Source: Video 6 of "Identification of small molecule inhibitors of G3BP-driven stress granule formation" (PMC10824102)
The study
The authors design small molecules meant to bind a pocket in the NTF2L domain of the RNA-binding proteins G3BP1/2, and test in vitro and in cultured cells what they do to stress granules (cytoplasmic RNA-protein condensates). Mirror-image compounds serve as controls.

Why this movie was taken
It follows TDP-43 and G3BP1 live during oxidative stress in the presence of one compound, G3Ib; a companion movie uses its mirror-image control, G3Ib′. Human U2OS cells were CRISPR-modified so that endogenous G3BP1 carries mRuby3 (red, left panel) and endogenous TDP-43 carries GFP (green, right panel); both panels show the same field. Cells were preincubated with 50 µM G3Ib (about 20 min in the methods), then exposed to 250 µM sodium arsenite. Per the methods, imaging began immediately after arsenite addition, on a spinning disk confocal with a 60× objective, one image per minute. The printed clock runs from 0 to 30 min. No scale bar is given.

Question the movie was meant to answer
Where are G3BP1 and TDP-43 in cells given G3Ib, and does the distribution of either change during arsenite exposure?

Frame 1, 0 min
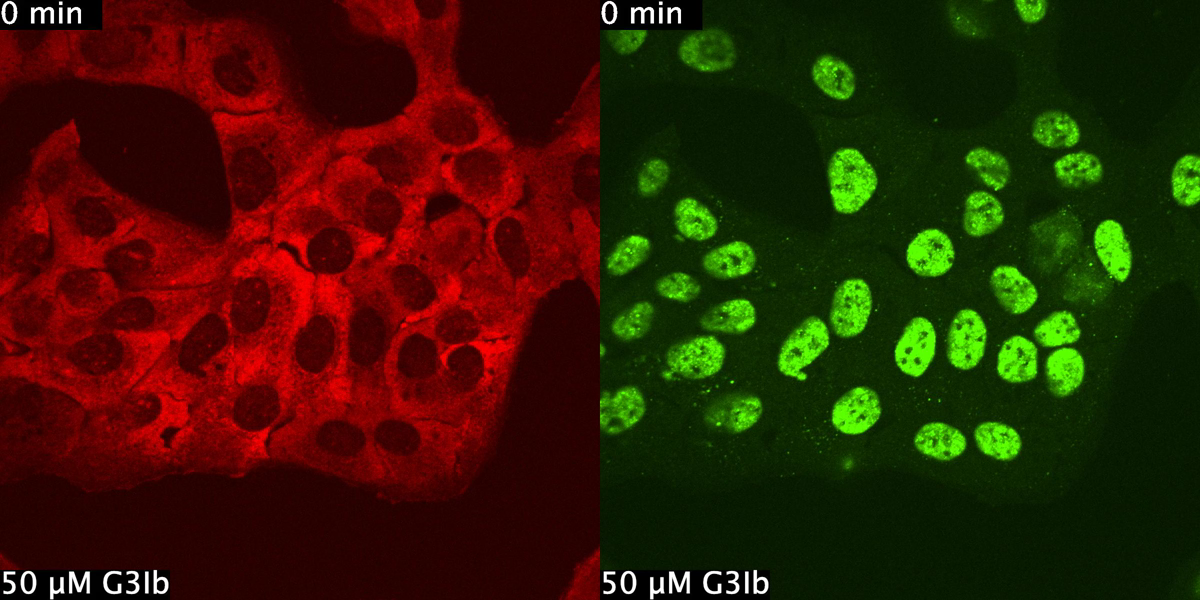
These U2OS cells carry two RNA-binding proteins that normally work in different compartments. G3BP1 stays dispersed in the cytoplasm until stress. In other work, arsenite activates the kinase HRI, eIF2α becomes phosphorylated, ribosomes run off, and the exposed mRNA drives G3BP1 to condense into stress granules. The NTF2L domain dimerises G3BP1 and offers a pocket that binds partners such as Caprin-1 and USP10; G3Ib occupies it and competes with Caprin-1 (reviewed in PMC13036192), which could weaken the network. TDP-43 works mostly in the nucleus, in splicing and RNA processing, but shuttles and can enter stress granules. The test is whether either protein redistributes under arsenite while G3Ib is present.

At the start, the cells look unstressed. G3BP1 fills the cytoplasm smoothly, is low in nuclei apart from a few faint dots, and forms no granules, so 20 min of compound has not itself triggered assembly. TDP-43 is concentrated in the nucleoplasm, with small brighter foci and dark holes that are probably nucleoli. Two neighbouring cells differ: TDP-43 fills their cytoplasm out to the cell borders, clearly above the level in their neighbours, and their nuclei are barely marked. They are probably sister cells just out of mitosis, when mixed nuclear and cytoplasmic contents have yet to be sorted; a partly missed nucleus could add to this. Sparse cytoplasmic specks in the TDP-43 channel have no obvious G3BP1 counterpart and could be autofluorescent vesicles. They precede any stress response, so they are the baseline for judging later puncta.

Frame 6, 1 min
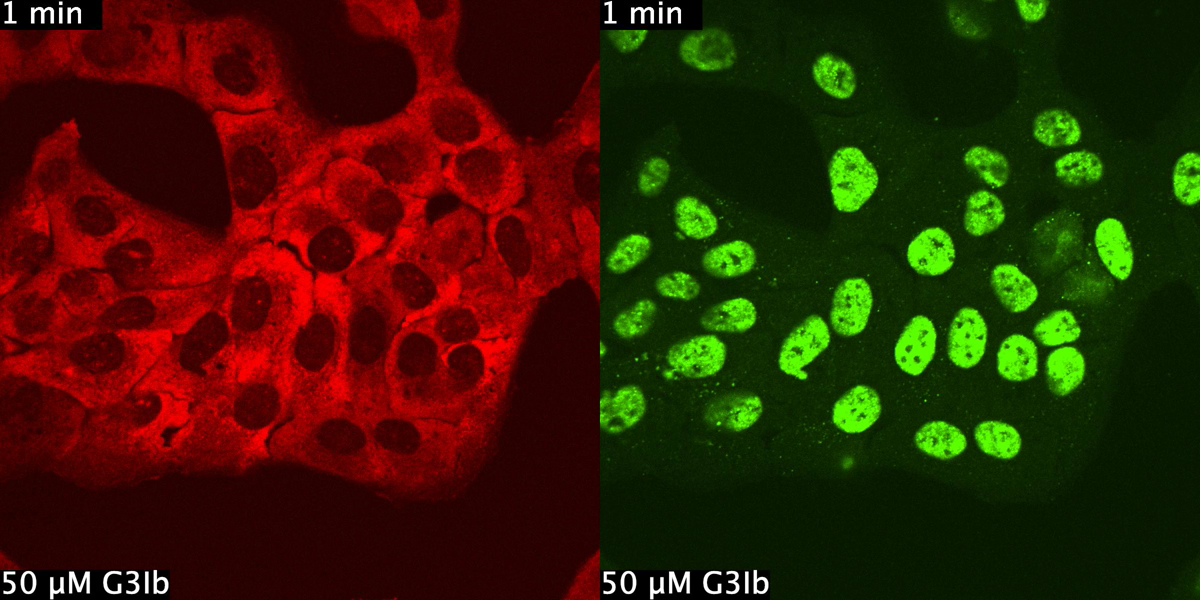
One minute into arsenite, neither protein has redistributed. G3BP1 remains dispersed through the cytoplasm with no granules, and TDP-43 remains nucleoplasmic around the same dark holes in nearly all cells. This says nothing yet about G3Ib: with this arsenite dose, cells given the mirror-image compound in the companion movie show no granules until about 12 min, because eIF2α phosphorylation must first stop initiation and elongating ribosomes must run off before enough mRNA is exposed to G3BP1.

G3BP1 looks modestly brighter in the cytoplasm and TDP-43 brighter in nuclei, and the borders between cells are crisper. New synthesis could not do this to two proteins in a minute, so a small focus shift is more likely. A few tiny dots in the G3BP1 channel lie inside nuclei and were already there at time zero, so they are not stress granules, which form in the cytoplasm. The two probable sister cells still hold much of their TDP-43 in the cytoplasm, and the sparse specks elsewhere are unchanged.

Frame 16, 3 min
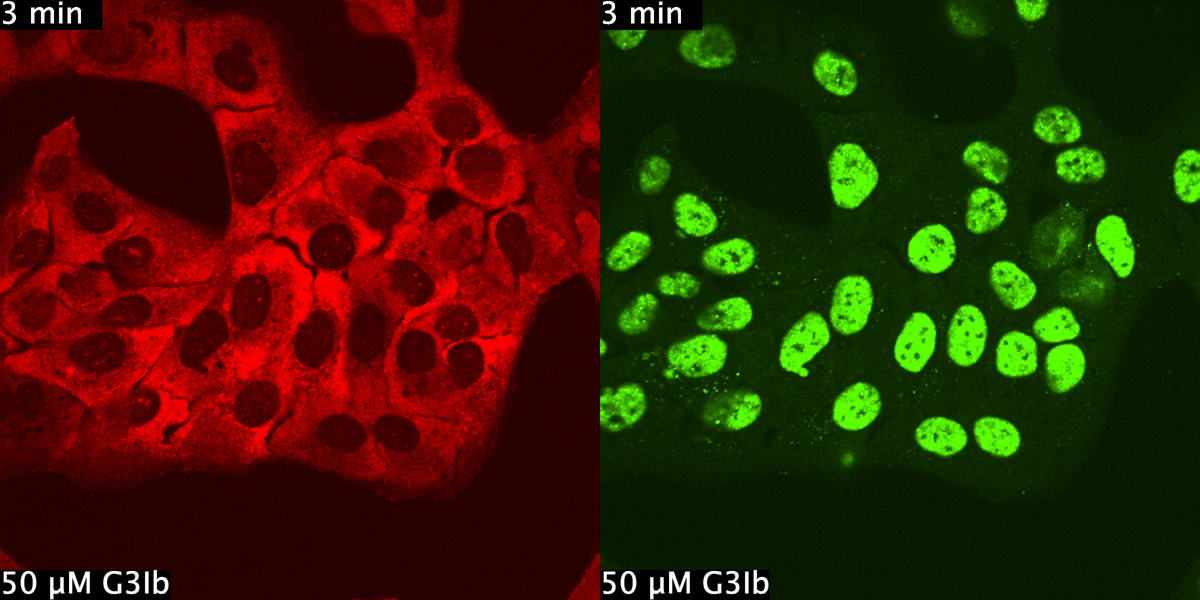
At 3 min of arsenite, the stress-granule pathway has still not reached a visible output. G3BP1 remains dispersed through the cytoplasm with no granules, and TDP-43 remains nucleoplasmic around the same dark holes in nearly all cells. Stress signalling and ribosome run-off may be under way, but neither is reported here, and this is still within the normal lag, so the absence of granules cannot yet be credited to G3Ib.

The two probable sister cells are already changing in the opposite direction from stress-induced export: TDP-43 in their cytoplasm has begun to fall, while a brighter patch grows where each nucleus lies. Nuclear import after division would do this; nuclei coming into focus could add to the brightening, but would not by itself empty the cytoplasm. The sparse cytoplasmic TDP-43-channel specks shift position from minute to minute without clearly growing or gaining G3BP1 partners, which fits small moving vesicles better than nascent granules. The clefts between several cells look darker and sharper. The cells may be retracting slightly, but a continuing focus shift could do the same.

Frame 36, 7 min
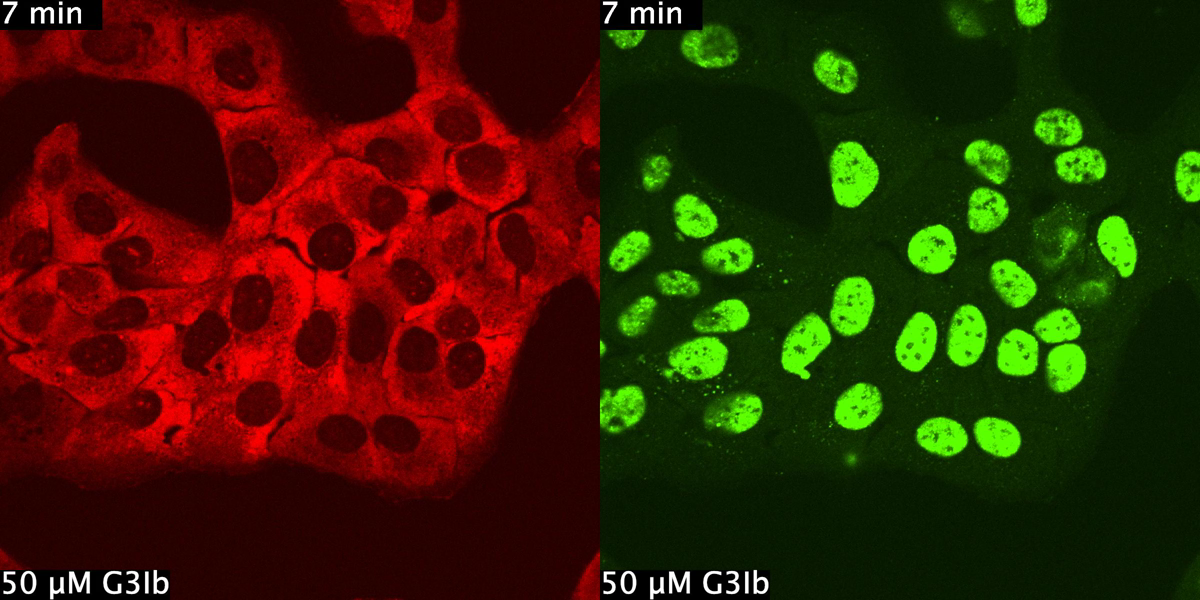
At 7 min, the cells still show no stress-granule assembly. G3BP1 remains dispersed through the cytoplasm, with a fine-grained texture but no discrete bodies that persist or grow, and TDP-43 stays concentrated in the nucleoplasm with no visible loss to the cytoplasm. Arsenite may already be slowing translation initiation, but the cells are probably still approaching the point where enough ribosome-free mRNA would test the G3BP1 network, so G3Ib still cannot be credited. Most nuclei have brightened and sharpened in the TDP-43 channel since the start, several up to the display ceiling; focus settling is likelier than a sheet-wide gain of nuclear protein.

In the two probable sister cells, TDP-43 keeps collecting in the nucleus, as a bright crescent in the upper cell and a rounded patch in the lower, while their cytoplasm stays brighter than the neighbours'. The cytoplasmic TDP-43-channel specks keep shifting without building up, again more like mobile vesicles than granules. A gap in the upper right of the sheet has narrowed, which weakens my earlier suggestion of general retraction; small edge movements or focus changes fit better. One nucleus keeps a small TDP-43-filled bulge present since the start, so it is a pre-existing nuclear shape rather than TDP-43 export.

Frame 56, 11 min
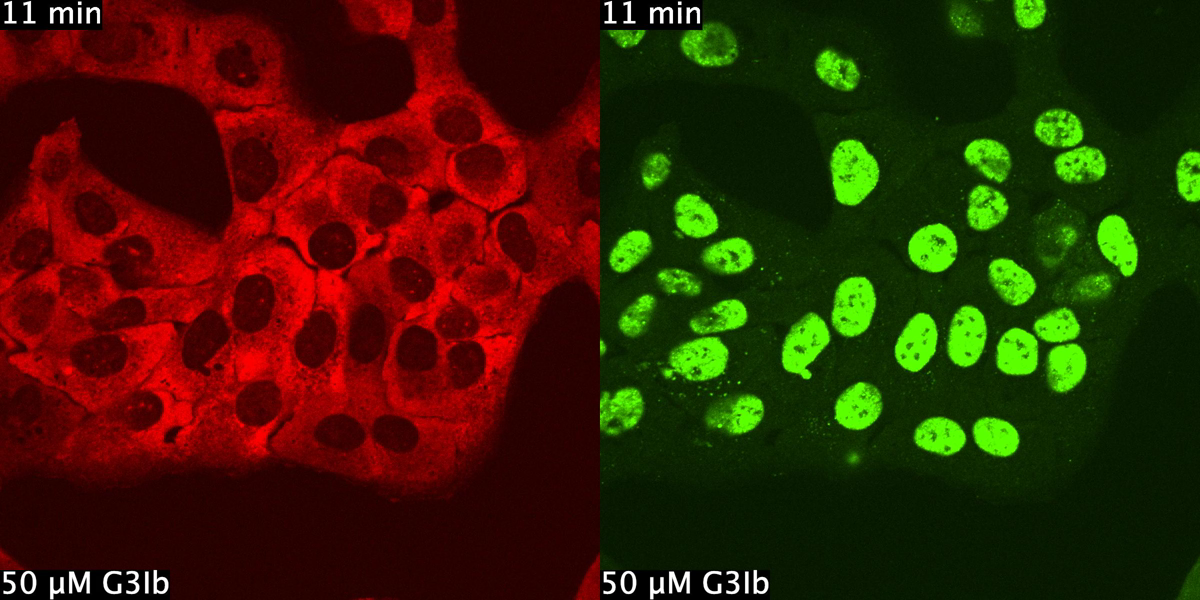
At 11 min G3BP1 has not condensed. It remains smooth through the cytoplasm around every nucleus, with no bodies that persist or grow. This absence is still not informative: with the same arsenite dose and the mirror-image compound, the companion cells are only at the edge of assembly at this time, with distinct granules from about 12 to 13 min. Higher arsenite brings granules sooner, within about 7 to 9 min in vehicle-treated cells of another movie from this study, so the lag depends on dose. If ribosome run-off is proceeding here, exposed mRNA should be accumulating and the next few minutes are the real test of whether G3Ib weakens the network.

TDP-43 stays nucleoplasmic in most cells, with no cytoplasmic build-up, and its specks are slightly fewer. In the two probable sister cells the nuclei have gained further TDP-43; the lower nucleus becomes brighter and more textured, mostly from 9 min onward, and excludes G3BP1 more clearly. Their cytoplasmic TDP-43 has fallen about a third to a half of the way to the neighbours' level. Completion of nuclear import after division explains both changes together; a moving focal plane may contribute.

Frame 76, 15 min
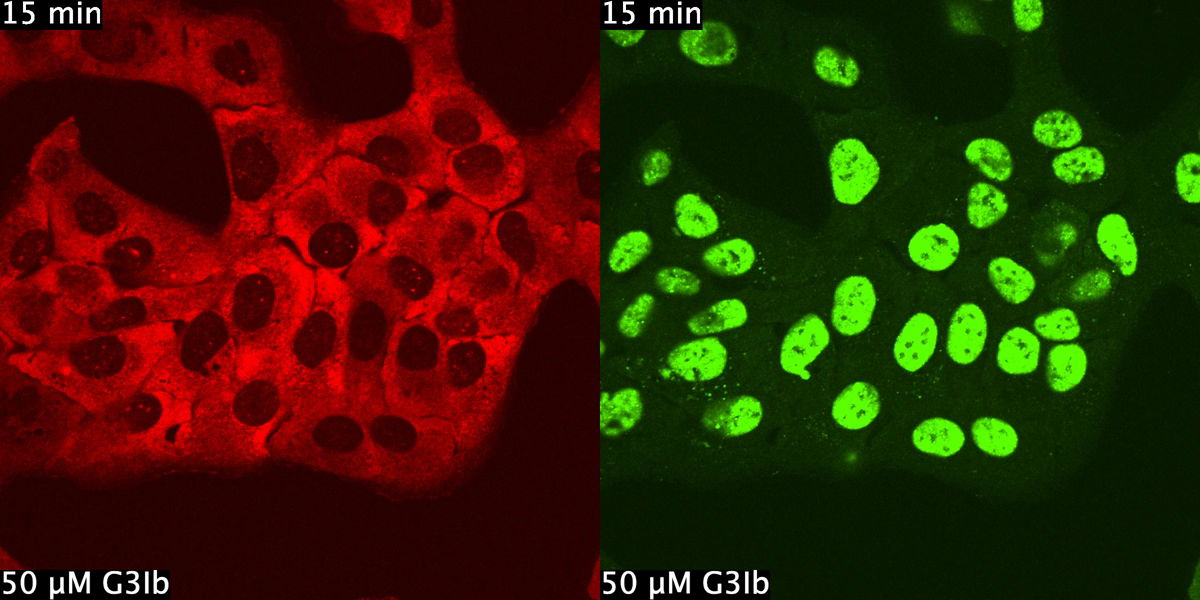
By 15 min, the cells have passed the onset of arsenite granules, and G3BP1 still has not condensed. It remains spread through the cytoplasm in every cell in view, with fine mottling but no bodies that persist or grow. In the companion movie with the mirror-image compound, many cells already carry bright G3BP1 granules at this time and arsenite dose. Failure across the whole sheet is therefore hard to blame on an ineffective dose or cell-to-cell variation, and fits G3Ib occupying the NTF2L pocket and weakening the protein-RNA network. Neither movie reports eIF2α phosphorylation or ribosome run-off, so an effect of G3Ib on upstream signalling is not excluded by images alone.

TDP-43 stays nucleoplasmic in most cells, without visible cytoplasmic gain. Both probable sister cells now have well-marked TDP-43 nuclei, the lower a clear oval and the upper a bright cap with a fainter rim, and their cytoplasm keeps dimming toward the neighbours' level, as expected if import is sorting the protein. The small intranuclear G3BP1-channel dots have become brighter and more numerous than at 7 min. They also rise in the mirror-image companion, so they are not caused by G3Ib; arsenite or time under the microscope could drive them.

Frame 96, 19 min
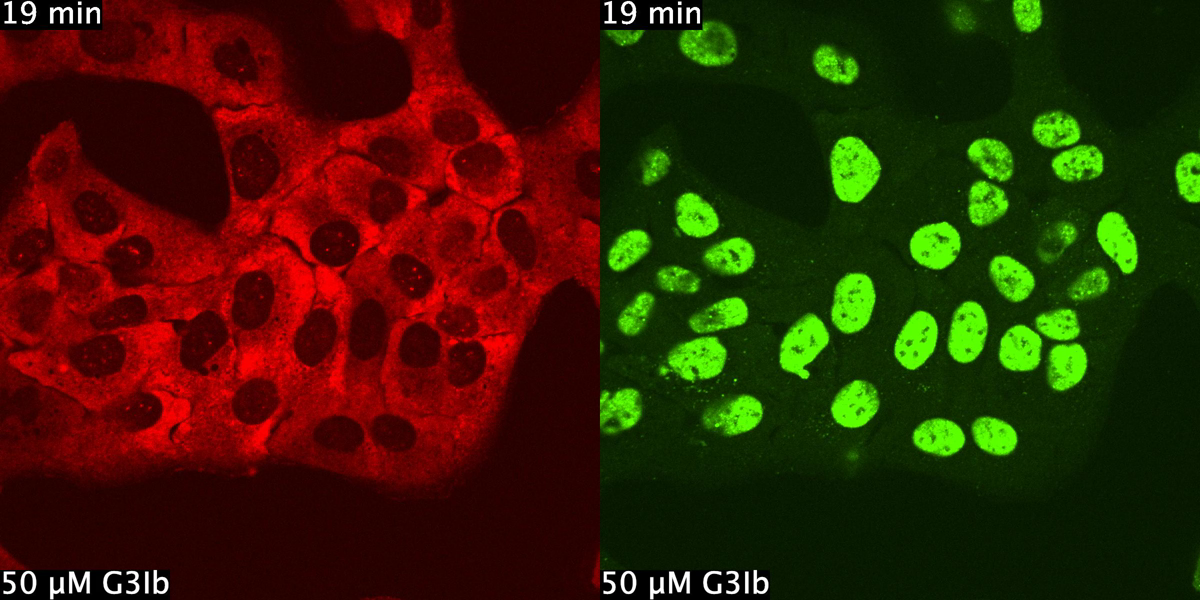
The arsenite-treated cells still keep G3BP1 dispersed. At 19 min it fills the cytoplasm with an unchanged fine mottle; no bright bodies persist or grow from minute to minute, and there are no depleted zones of the kind expected if condensates were drawing protein in. In the companion cells with the mirror-image compound, granules are by now enlarging while new ones appear, so the block, or a very long delay, is specific to the active form. This strengthens the case that G3Ib prevents NTF2L-dependent assembly, though upstream signalling is not measured here.

TDP-43 remains nucleoplasmic, and its dark holes keep their arrangement, so arsenite has not visibly driven it into the cytoplasm. Its cytoplasmic specks keep shifting, are fewer than at the start, and gain no G3BP1. In the two probable sister cells, cytoplasmic TDP-43 has lost most of its excess over the neighbours; the upper nucleus now has a bright cap, a thin rim and a dark rounded area, probably an indentation or a large nucleolus. Elsewhere the intranuclear G3BP1-channel dots have risen further in number and brightness in several nuclei. A small gap low in the sheet has narrowed to a slit, so cell edges still move.

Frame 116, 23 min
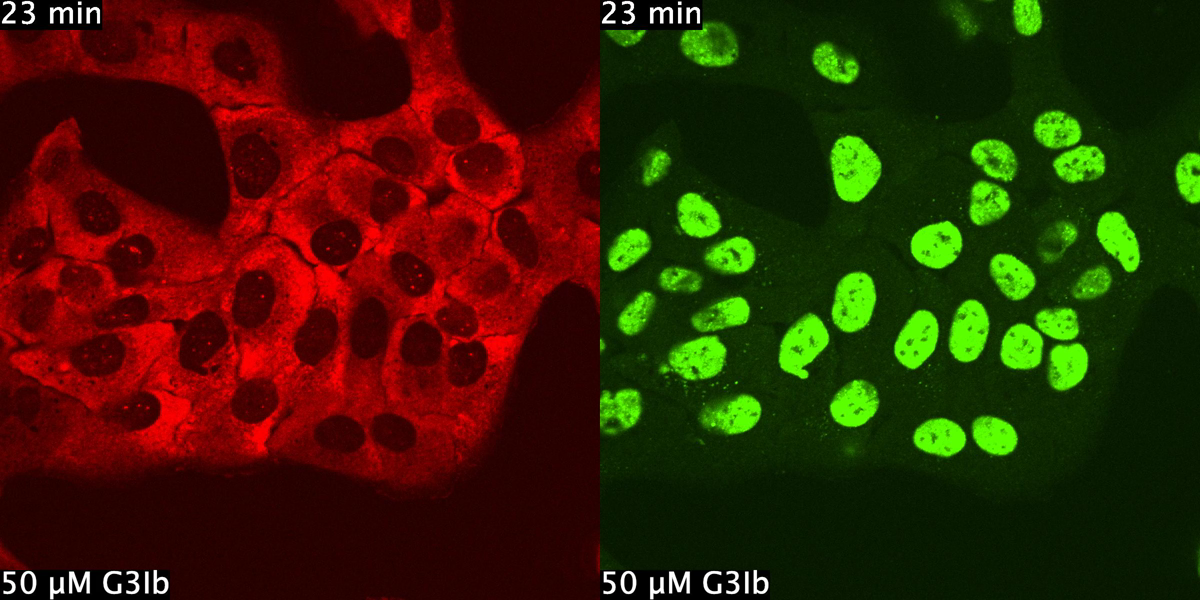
The cells still do not convert dispersed G3BP1 into stress granules by 23 min. G3BP1 stays spread through the cytoplasm of every cell in view, and the few small bright spots there neither multiply nor grow. Slow nucleation becomes less likely as an explanation, because once nuclei form, recruited mRNA and G3BP1 normally enlarge them within minutes, as they do in the mirror-image companion. The persistent lack of growth fits a G3BP1 network held below its condensation threshold, though still without showing that mRNA was released from ribosomes.

TDP-43 remains nucleoplasmic. Many nuclei are at or near display saturation, so a modest nuclear loss could be hidden; the unchanged dim cytoplasm is the better evidence against large-scale export. With no granules to recruit it, this does not show that G3Ib acts on TDP-43 directly. The two probable sister cells now hold nearly all their TDP-43 in the nucleus, so their import worked despite arsenite and G3Ib. In one nucleus in the upper right of the sheet, a dark hole opens into a notch at the edge, probably a fold or shallow indentation moving through focus. At the upper edge of the field, a dim rounded body containing both proteins, perhaps a dividing or distressed cell, starts to elongate and narrow.

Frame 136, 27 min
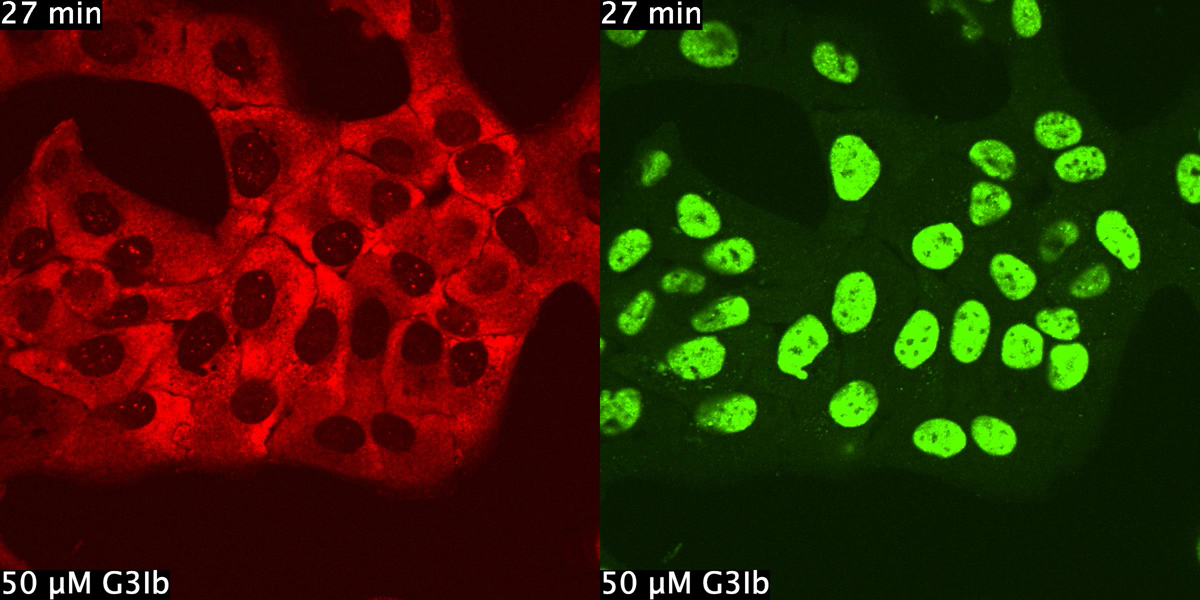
The cells still hold G3BP1 in its dispersed state at 27 min of arsenite. It fills the cytoplasm of every cell in view, and no spots grow, fuse or draw in the surrounding protein. A few small dark holes lie beside a nucleus in the left half of the sheet. They are probably vesicles or lipid droplets that exclude G3BP1, the opposite of condensates that concentrate it. The result still fits G3Ib keeping the NTF2L-dependent network below its assembly threshold, but adds no evidence on upstream stress signalling.

TDP-43 remains nucleoplasmic, with the same dark holes and no cytoplasmic build-up. Its cytoplasmic specks have declined gradually to fewer than half their starting number, so they are not maturing into stress-induced aggregates; focus, bleaching or vesicle loss could explain the fall. The frame at 27 min is also briefly dimmer in both channels, a focus or illumination dip. In the two probable sister cells the cytoplasm is now close to the neighbours' level, while their nuclei stay dimmer than those around them; a slight G3BP1 veil suggests that the section grazes each nucleus. The dim body at the upper edge has drawn into lobes joined by a narrow bridge. A division furrow or blebbing would both look like this, and most of it is out of view.

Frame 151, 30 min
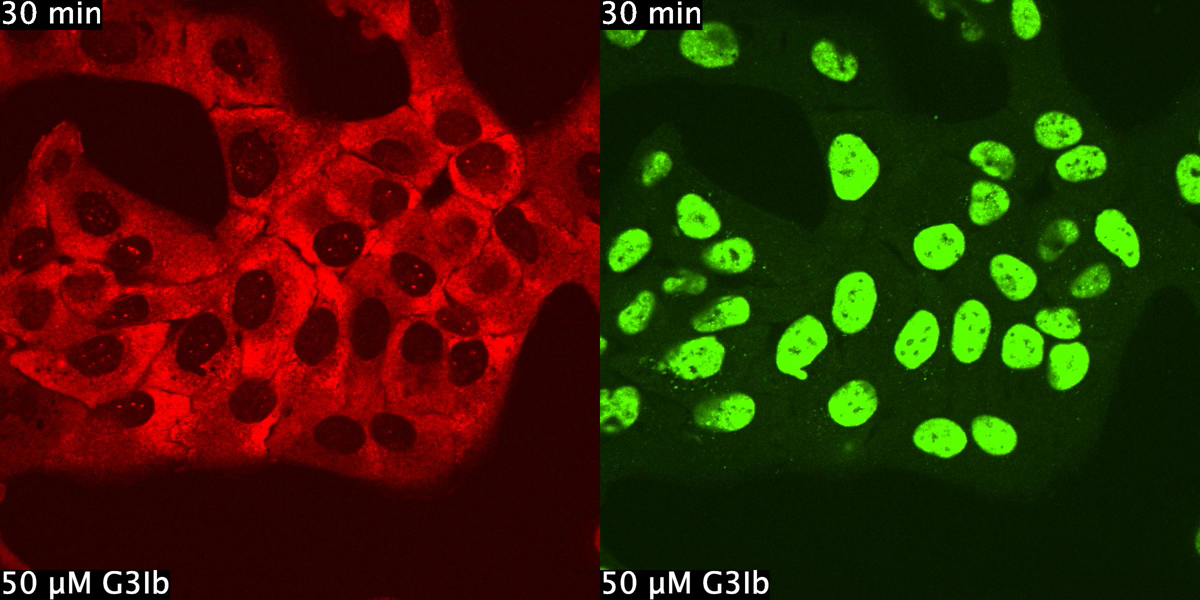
Through 30 min of arsenite, G3BP1 stays dispersed in the cytoplasm of every cell in view. No bodies grow, fuse or deplete their surroundings, whereas the companion cells given the mirror-image compound are full of bright granules at this time. The whole record fits G3Ib blocking NTF2L-dependent condensation in a way that depends on the correct mirror form, and assembly seems prevented rather than slightly delayed. The companion also shows that this arsenite dose works; a direct readout of eIF2α or translation would test the upstream step.

Most cells keep TDP-43 nuclear, without broad cytoplasmic gain. In the companion, by contrast, part of the cytoplasmic TDP-43 collects at G3BP1 granules while the nuclei stay bright, so what is missing here is that recruitment, not a large nuclear exit. The two probable sister cells have almost finished moving their cytoplasmic TDP-43 into the nucleus. Specks beside one nucleus at the lower left recover slightly after the dip at 27 min but are no more numerous than at the start. They have no matching G3BP1 bodies, so vesicles remain likelier than stress granules, though small G3BP1-independent TDP-43 assemblies cannot be excluded. The intranuclear G3BP1-channel dots are much brighter than at the start, the one G3BP1 change that arsenite may have produced.

